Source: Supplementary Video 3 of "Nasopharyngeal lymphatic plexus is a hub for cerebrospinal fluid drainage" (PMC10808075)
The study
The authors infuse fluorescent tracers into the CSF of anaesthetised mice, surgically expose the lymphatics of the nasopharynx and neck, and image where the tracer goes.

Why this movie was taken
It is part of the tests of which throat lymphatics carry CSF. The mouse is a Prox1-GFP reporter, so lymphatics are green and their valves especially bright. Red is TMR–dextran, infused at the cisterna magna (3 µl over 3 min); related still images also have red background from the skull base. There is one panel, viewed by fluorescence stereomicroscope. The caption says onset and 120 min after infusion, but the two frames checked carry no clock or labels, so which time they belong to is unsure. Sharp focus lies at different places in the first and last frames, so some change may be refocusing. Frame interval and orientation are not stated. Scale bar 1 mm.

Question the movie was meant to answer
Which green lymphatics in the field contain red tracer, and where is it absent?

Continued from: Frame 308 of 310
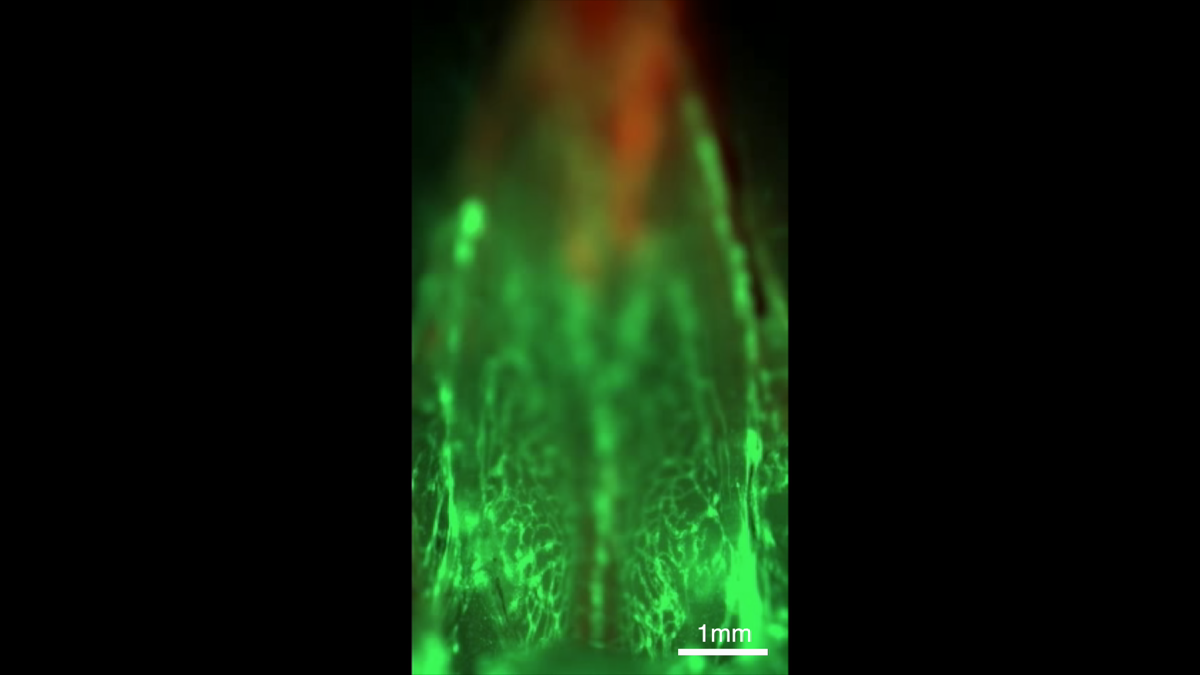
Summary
Nasopharyngeal lymphatics carry CSF selectively here. TMR–dextran mixes with CSF and crosses cell layers poorly, so its presence in a lymphatic reports drainage, while Prox1-GFP maps vessels whether or not they carry CSF. At frame 1 one longitudinal vessel beside the midline is already filled for about 2 mm, and its partner holds weaker tracer for a little over 1 mm, clearest distally.

From frame 1 to 308 neither column visibly lengthens or enters another vessel. The gradual change is a focus sweep toward the viewer through one drainage state, not filling. By frame 81 fine vessels beside the columns are sharp. By frame 204 looped networks join the converging arms. By frame 274 a honeycomb of thin-walled polygons flanks the midline tract, and by frame 308 the dense flank mesh is sharp. Apart from one faintly traced patch where an arm begins, none shows distinct tracer. Elsewhere such meshes absorb local tissue fluid, so this one is probably a mucosal plexus. With no clock, neither elapsed time nor drainage rate can be given.

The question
The movie answers this partly. Two longitudinal lymphatics beside the midline contain tracer, one strongly and its partner weakly; frames 1 and 81 show this best. Three smaller tracer signals stay in place throughout: a short streak at the outer edge of the upstream plexus (1), a faint patch about 0.3 mm beyond the partner's end, at the start of one arm (81 to 204), and a lateral streak without matching Prox1-GFP (204), which may not be lymphatic. Distinct tracer is absent from the fine vessels between the columns (81), the rest of the looped network (204), the midline tract (204, 274), the honeycomb (274) and the flank mesh (308).

Absence is convincing where vessels are sharp, but less so near the blurred channel ends, where vessels may continue beneath other tissue, and in the very bright lateral structures. Diffuse tracer-channel glow is probably skull-base or tissue background. The movie appears to hold one state, probably after infusion since tracer is already present, so it cannot compare onset with 120 min. A companion movie from the same study, 30 min after infusion, likewise shows tracer in the upstream plexus and paired channels but not distinctly in the flank mesh.

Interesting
First, the paired channels fill unequally. This could reflect uneven CSF delivery, valve state, or simply depth; local pumping is less likely because this plexus lacks smooth muscle (PMC13669845), though downstream collectors could pull unequally. I am confident of the unequal signal but not of its cause. Repeating the infusion in several mice, with both channels filmed in fixed focus, would show whether one side is consistently favoured.

Second, the untraced honeycomb lies close to the filled channels. It could be a separate mucosal bed, or be connected but protected by valves or pressure; the faintly traced patch at the start of one arm suggests that the partner at least reaches the network's edge. The honeycomb's lack of distinct tracer is fairly certain; its separateness is not. A second tracer injected into the mucosa, followed by cleared-tissue three-dimensional imaging, would reveal any junctions and where each bed drains.

Third, fine branches seem to meet at a node and approach an intensely Prox1-GFP-positive lateral structure (frame 308). This could be a plexus outlet, but overlap is possible, and Prox1 is not exclusive to lymphatics: venous sinusoids of the nasal mucosa also express it (PMC11358012). I am unsure. VEGFR3 and valve-marker staining, with optical sections and a blood tracer, would test it; LYVE1 alone would not, since many nasal lymphatics lack it (PMC11358012).

